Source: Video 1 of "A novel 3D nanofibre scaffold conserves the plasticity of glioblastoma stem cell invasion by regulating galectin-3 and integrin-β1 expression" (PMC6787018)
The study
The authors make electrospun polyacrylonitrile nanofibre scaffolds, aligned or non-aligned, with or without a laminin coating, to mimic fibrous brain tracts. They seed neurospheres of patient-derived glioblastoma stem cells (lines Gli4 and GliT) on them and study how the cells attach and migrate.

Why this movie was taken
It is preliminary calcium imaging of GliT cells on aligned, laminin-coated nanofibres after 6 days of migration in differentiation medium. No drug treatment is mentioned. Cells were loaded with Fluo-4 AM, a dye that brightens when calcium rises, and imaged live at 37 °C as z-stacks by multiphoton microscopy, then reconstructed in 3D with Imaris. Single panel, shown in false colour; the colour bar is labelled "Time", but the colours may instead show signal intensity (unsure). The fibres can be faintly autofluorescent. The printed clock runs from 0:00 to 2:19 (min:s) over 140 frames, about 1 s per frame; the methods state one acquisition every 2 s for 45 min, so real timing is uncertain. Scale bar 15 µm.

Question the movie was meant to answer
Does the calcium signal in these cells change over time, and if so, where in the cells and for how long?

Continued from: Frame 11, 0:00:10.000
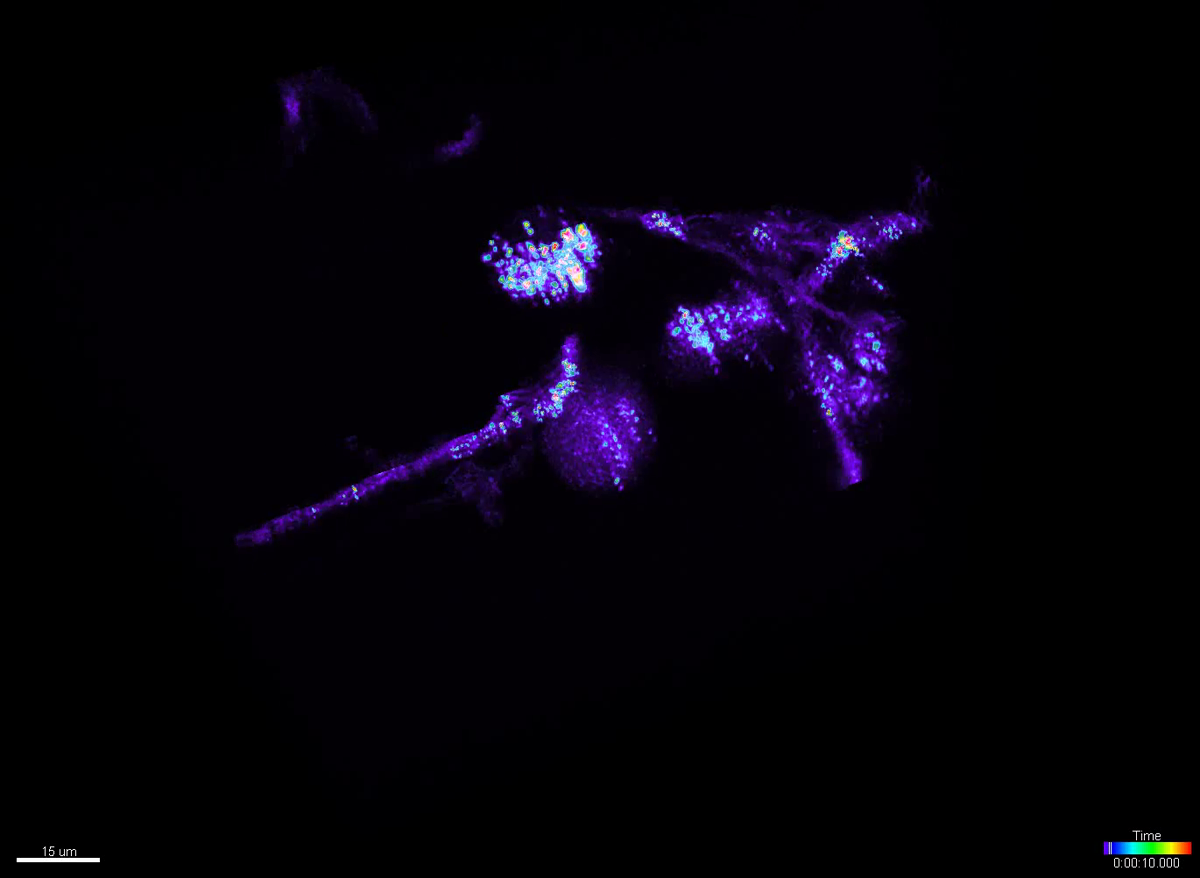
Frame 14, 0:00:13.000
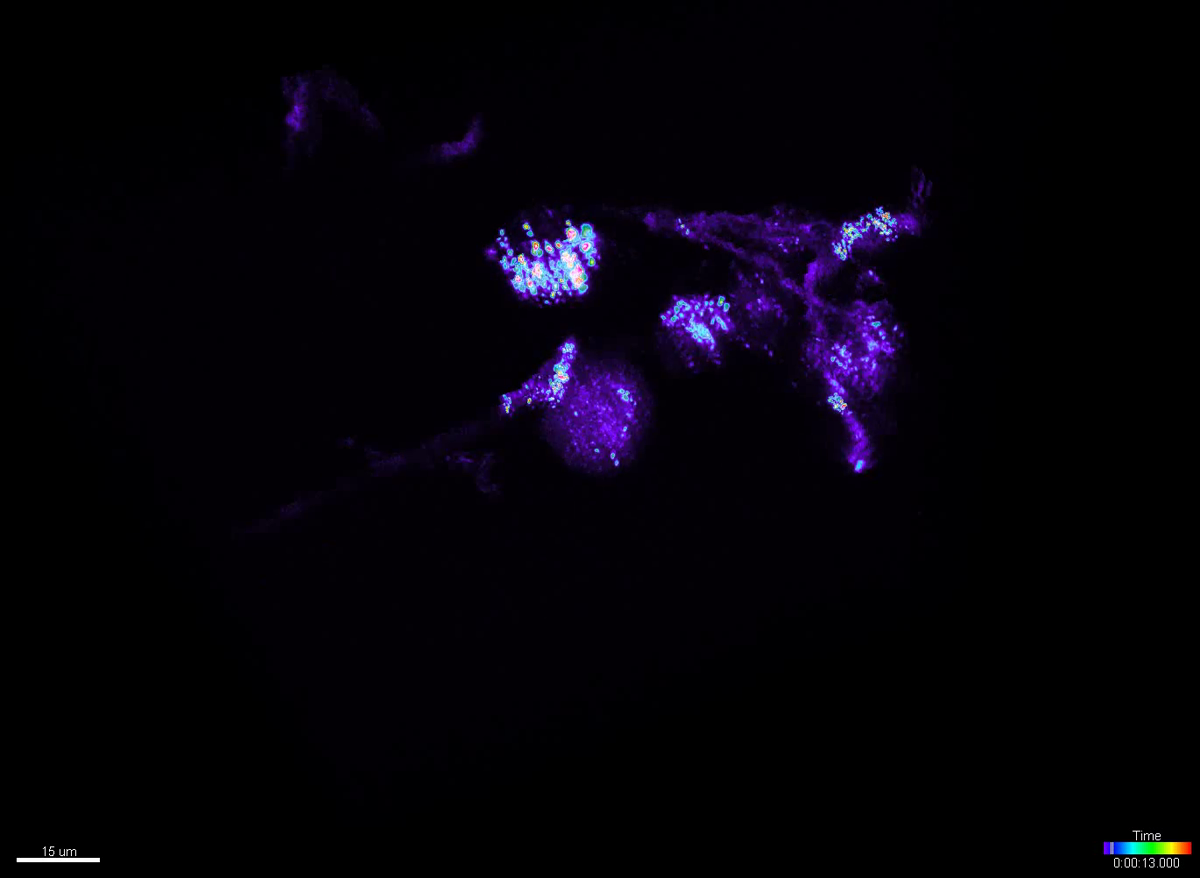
The clearest calcium candidate is now the upper arm of the right-hand group, where the single Fluo-4 cluster weakens, a second intense one appears nearer the tip, and both end as a bright stretch about 12 µm long. Calcium could be recruiting neighbouring ER release sites or entering through the membrane, but the tip side already held weak spots, so this is not a clean travelling front. The thin-process site fades over successive steps while its shaft stays visible, which fits a brief rise ending better than a permanently dye-rich varicosity.

The descending process gains a hotspot partway along, which weakens by the end as its tip brightens; this is a fresh candidate. The near-edge cell keeps its one-sided signal as the adjoining lit region fades, favouring a sustained local elevation or retained dye within that cell. The large lower cell's far shaft abruptly vanishes while hotspots near the soma persist, again probably reflecting sampling depth.

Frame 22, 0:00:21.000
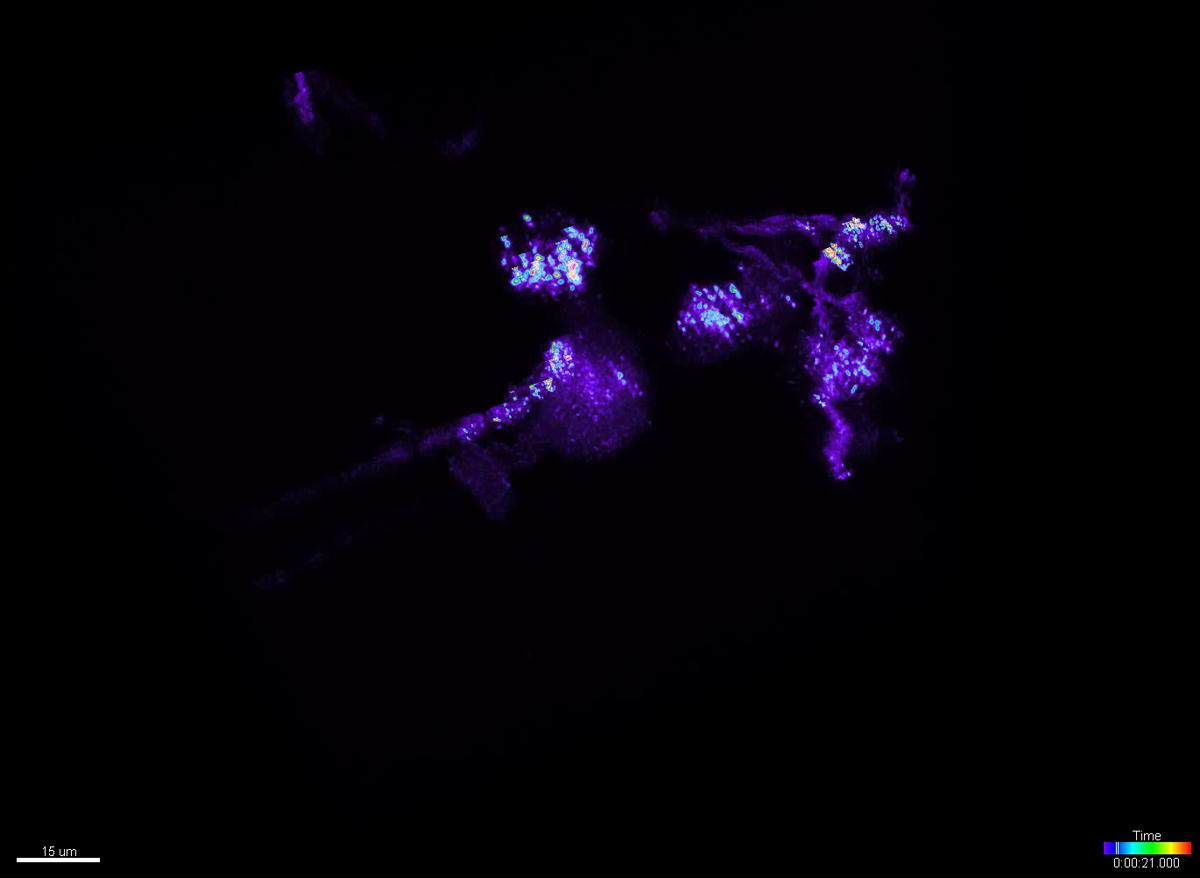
The large lower cell produces the strongest calcium candidate so far, at the base of its processes. As the short upright process shortens into a compact spot 6–8 µm across, its Fluo-4 signal climbs, peaks around 17–18 s and falls by 20 s. This rise and decay over several steps would suit a burst of ER release or membrane entry followed by clearance, and the soma stays dim, so any rise is confined. However, the long process nearly disappears as the spot brightens, then regains its shaft and proximal puncta as it fades. A process folding or tilting, stacking its dye into one place, fits that exchange equally well, and a faint sheet appearing beside the shaft also points to changing geometry. The puncta could instead mark outward spread, but no clean front is visible.

The right-hand group's upper arm stays active, with a compact hotspot now at its inner end, while the descending process loses its hotspot and then its bright tip. The near-edge cell's signal persists and covers more of its body, weakening the one-sided release idea.

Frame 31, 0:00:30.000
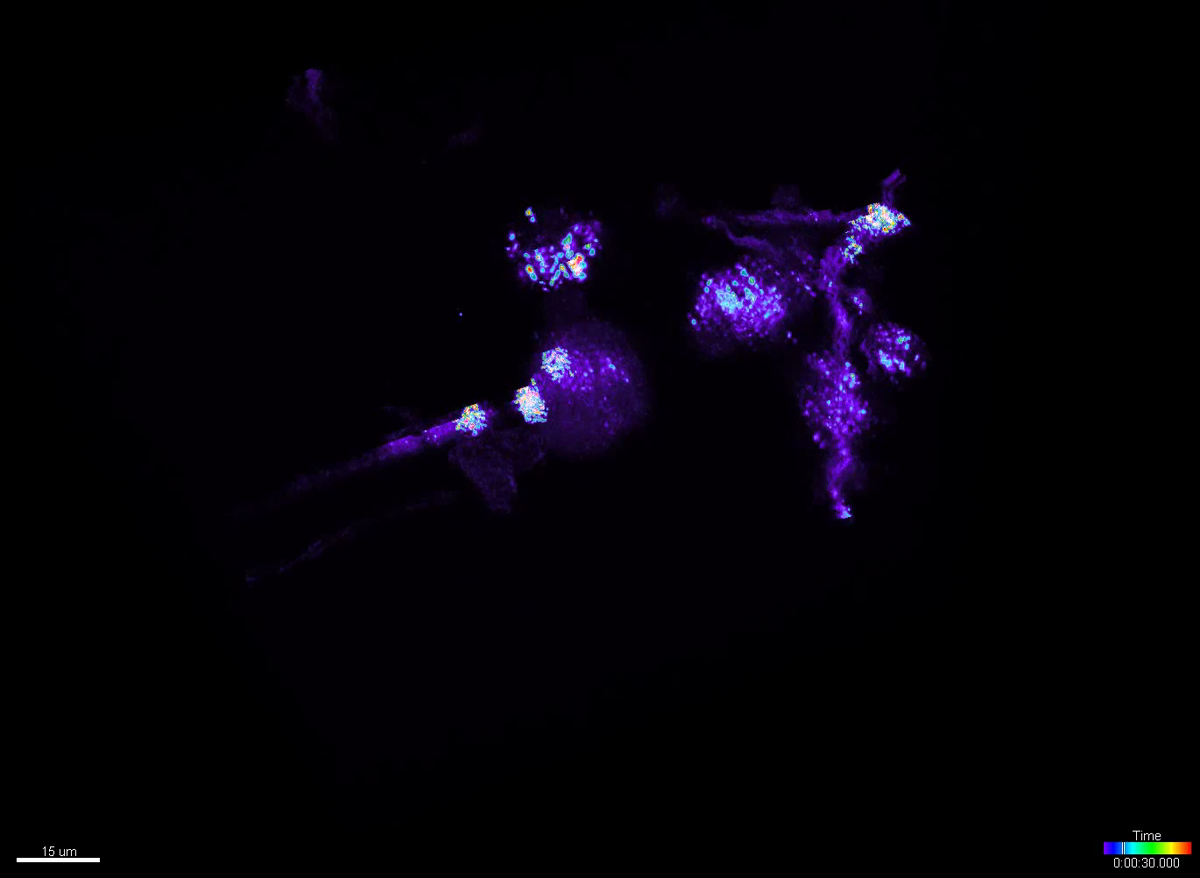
The long process of the large lower cell changes from a nearly continuous chain of puncta into three bright beads, each about 5–6 µm across, with the shaft between them fading. The basal bead brightens first and weakens at 30 s. The middle one flares at 25 s, again from 28 s, and slides about 4 µm toward the soma, while the outer one becomes strong only at 30 s. Staggered ER release at varicosities would fit the timing. The sliding fits cytoplasm and dye pooling into swellings as the process pearls, which in other cells can follow cytoskeletal stress or calcium overload, or the soma drawing in its process. The basal rise occurs while the neighbouring chain is still bright, which weakens the earlier folding explanation and modestly supports a recurring site. The soma stays dim and fades further.

In the right-hand group, a granular lobe gradually separates into a round body, possibly a bleb or a neighbouring cell, and the descending process reaches farther. The upper arm's inner hotspot disappears early; an intense tip cluster builds up over the last two steps. The near-edge cell's signal now spans most of its body, further weakening one-sided release.

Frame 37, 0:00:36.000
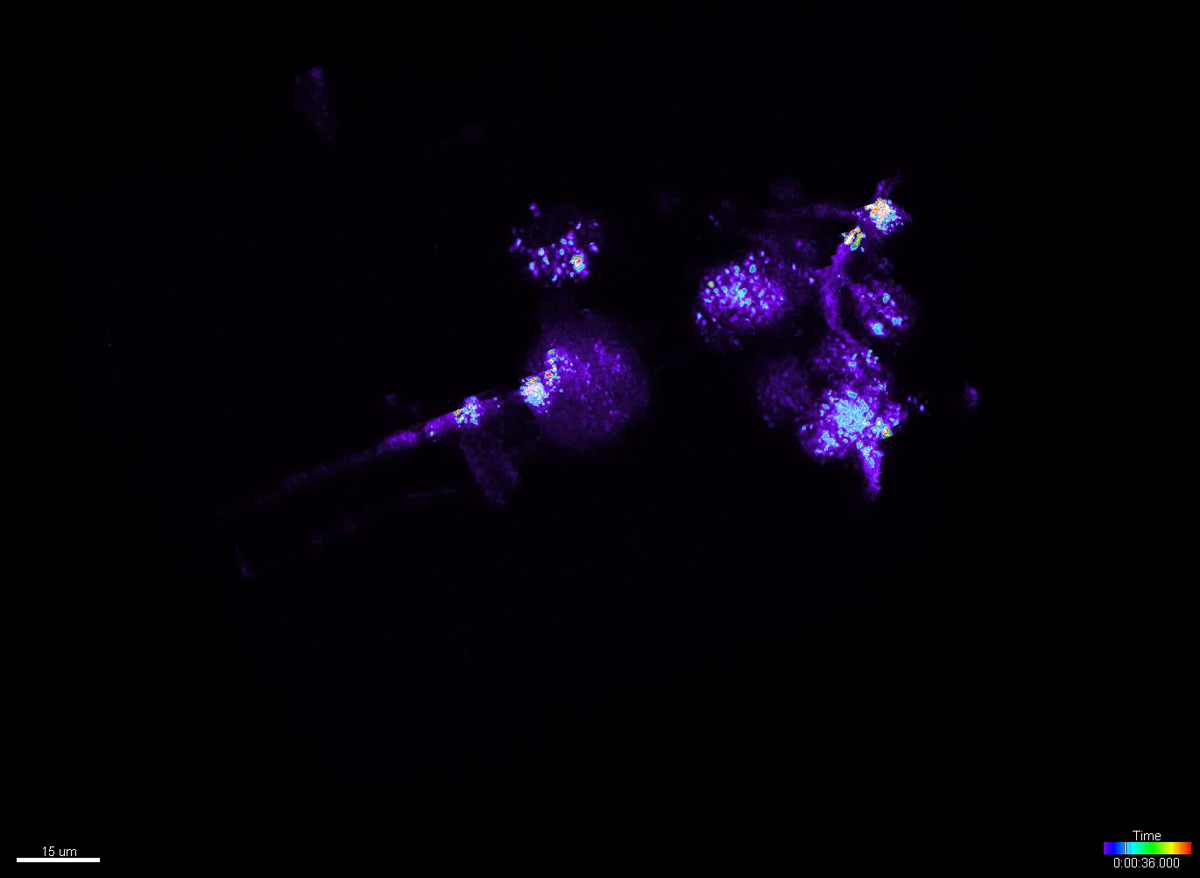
The right-hand group's descending process swells near its tip. A small side bleb appears first, the neighbouring segment then broadens over several steps into a lobed body about 15 µm across, and strong granular Fluo-4 signal fills it only in the last step. Actomyosin pressure driving cytoplasm into blebs could explain the swelling, with calcium entry or ER release following. Because shape changes before signal, nothing here shows calcium triggering it. The granular lobe above meanwhile separates into a dimmer round body alongside, so a cell rolling or moving through the imaged depth remains possible, especially if the true interval exceeds one second.

The upper arm's tip cluster stays intense throughout, so it is a sustained local signal rather than a brief flash; a second hotspot strengthens beside it at the end.

In the large lower cell, the middle bead persists while the basal and outer beads fade and partly recover. The shaft between them is fainter but visible again, weakening irreversible pearling. The rounded cell becomes sparser and dimmer, consistent with falling calcium, dye loss or movement out of depth.

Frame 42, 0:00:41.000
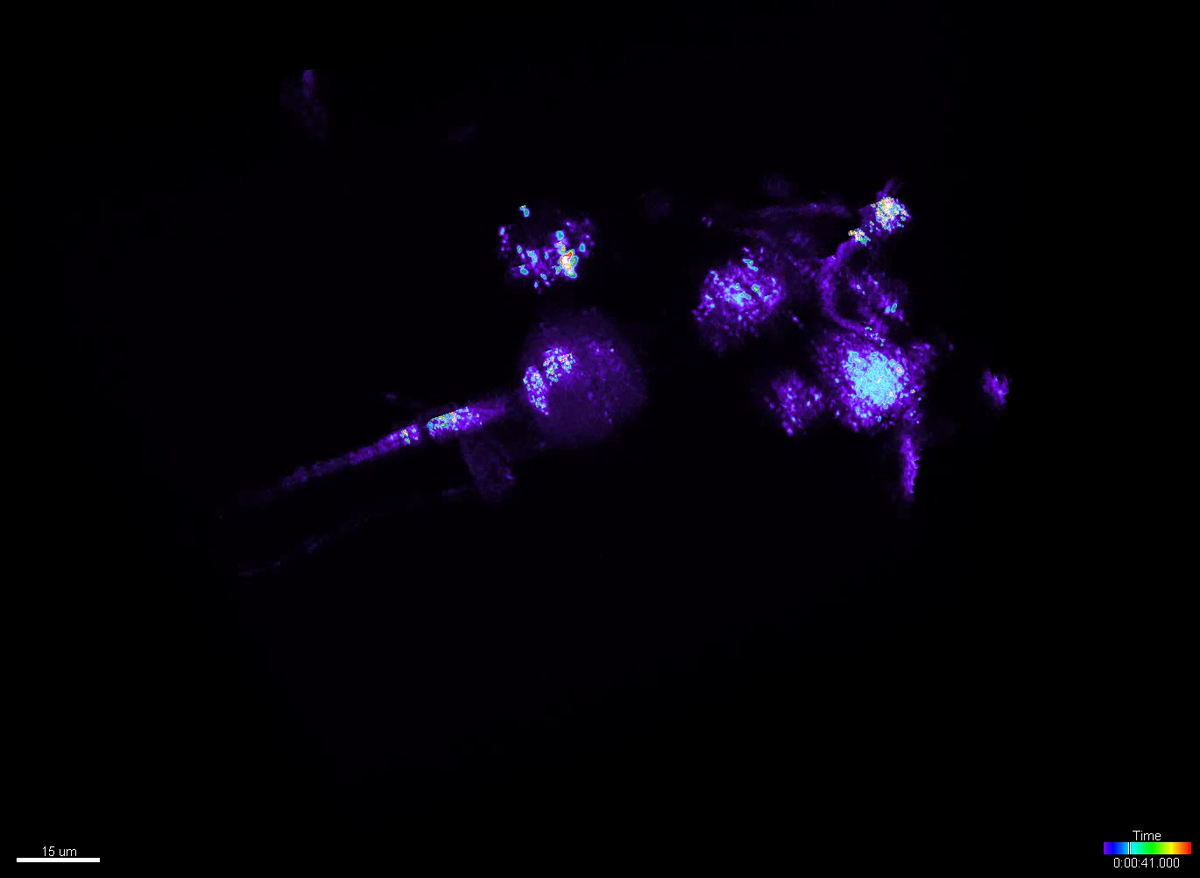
The swollen part of the descending process now behaves like a cell body. It rounds up to almost 20 µm across, shifts about 8 µm back toward the group and leaves a thin, lengthening process below it, so the earlier bleb reading looks less likely than a soma rounding or rolling into view. Its strong Fluo-4 signal spreads early into a broad central zone and holds through the interval. That fits sustained calcium elevation, perhaps ER release maintained by store-operated entry, but rounding also thickens the dye path. Such a shift in five steps far exceeds migration of U87 glioma cells, about 50 µm/h (PMC3972233), even if each step lasts some 19 s, so sample movement or sudden relaxation of the process is likely.

The upper arm's tip cluster remains intense, now about 12 s by the clock, a sustained local elevation or a dye-rich ending. In the large lower cell, the basal bead brightens again just inside the soma edge, beside the middle bead that has slid up to it, so two patches sit there. The outer bead lengthens and shifts about 4 µm farther along the shaft, weakening fixed release sites. The rounded cell's hotspot strengthens, arguing against steady dye loss there.

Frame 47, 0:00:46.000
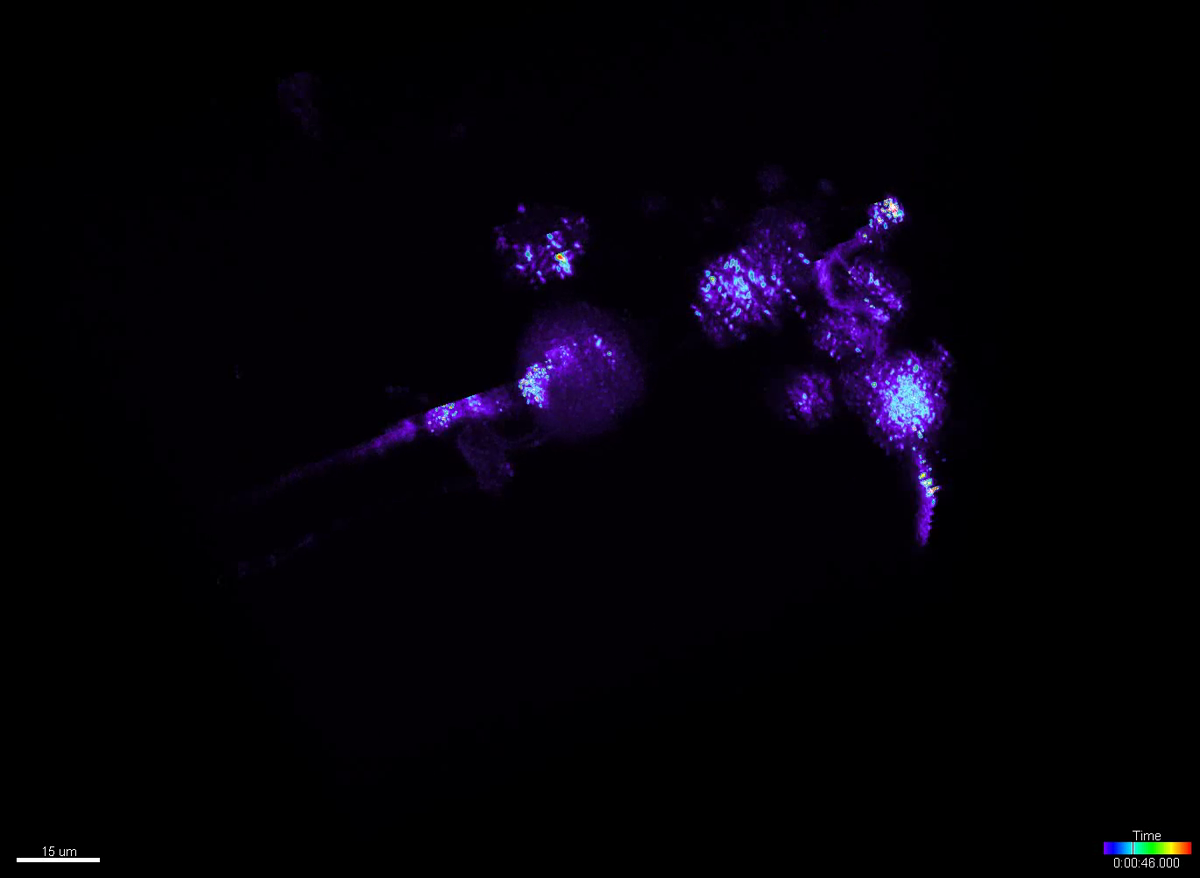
The descending process of the right-hand group is now the best candidate for a local calcium rise. Fluo-4 hotspots appear midway along it at about 43 s, spread through its upper half, then concentrate into an intense site by 46 s while the tip stays dim. Clustered ER release or membrane entry at one stretch could do this. The neighbouring soma was already bright, so spread from it is possible, but no front crosses the gap. The process also lengthens from roughly 11 to 16 µm as the soma slides about 7 µm away from the group, so dye shifting into view remains an alternative. That soma stays bright but its brightest area has begun to shrink, suggesting a slowly declining elevation or dye loss, and a dimmer lobe is exposed behind it, supporting a separate cell body rather than a bleb.

The upper arm's tip cluster shrinks and its inner hotspot fades after about 15 s, more like a slow decay than a permanently dye-rich ending. In the large lower cell, the bead at the soma edge, formerly the middle one, strengthens around 45 s, while the original basal bead just inside the edge fades and the outer bead stays drawn out along the shaft. The rest of the soma stays dim.

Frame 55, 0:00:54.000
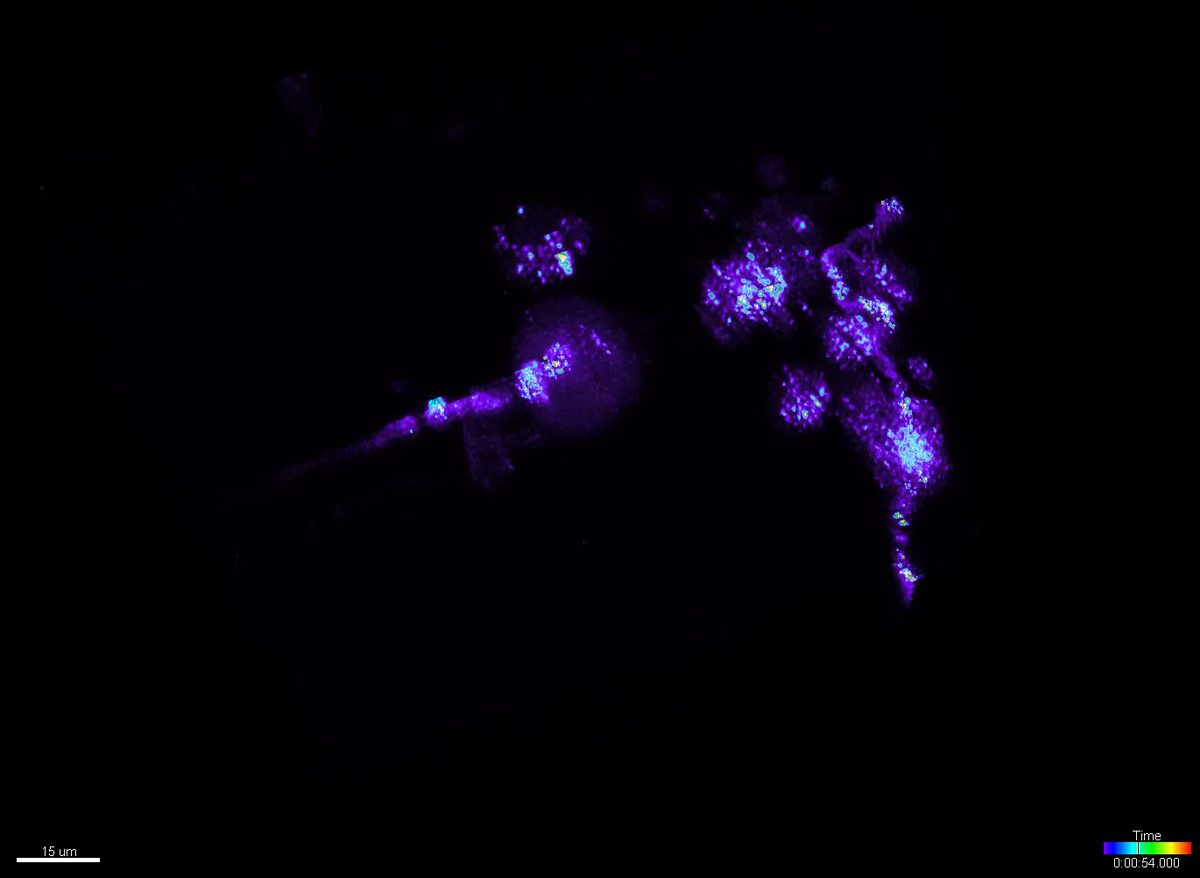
Calcium may be passing inward along the upper arm of the right-hand group. Its tip cluster flickers at about half its earlier bright area, most strongly at 47–49 s, and is nearly gone by 54 s, so the decay is uneven but real. An inner spot strengthens at 47–50 s, hotspots line the limb beyond the bend at 50–53 s, and an intense cluster forms at the arm's base by 53 s. That is roughly 25 µm in about 5 s, slow for a wave but compatible with ER release sites recruiting one another. However, the next stretch of strand, beyond the base, already lights at 50–51 s, and weak spots lay near the base before, so independent sites fit at least as well as a front.

The descending process loses its midway hotspot by about 49 s, and its tip brightens only at 53–54 s, with scattered beads between. The rise there was therefore brief, though outward spread is unproven. Its soma is still bright but dimming, and moves about 8 µm farther away, mostly after 49 s, exposing a punctate strand back to the group. This could be a tether or an underlying process; movement still confounds both signals.

In the large lower cell, the original basal bead lights again from about 51 s just inside the soma edge, while the rest of the soma stays dim.

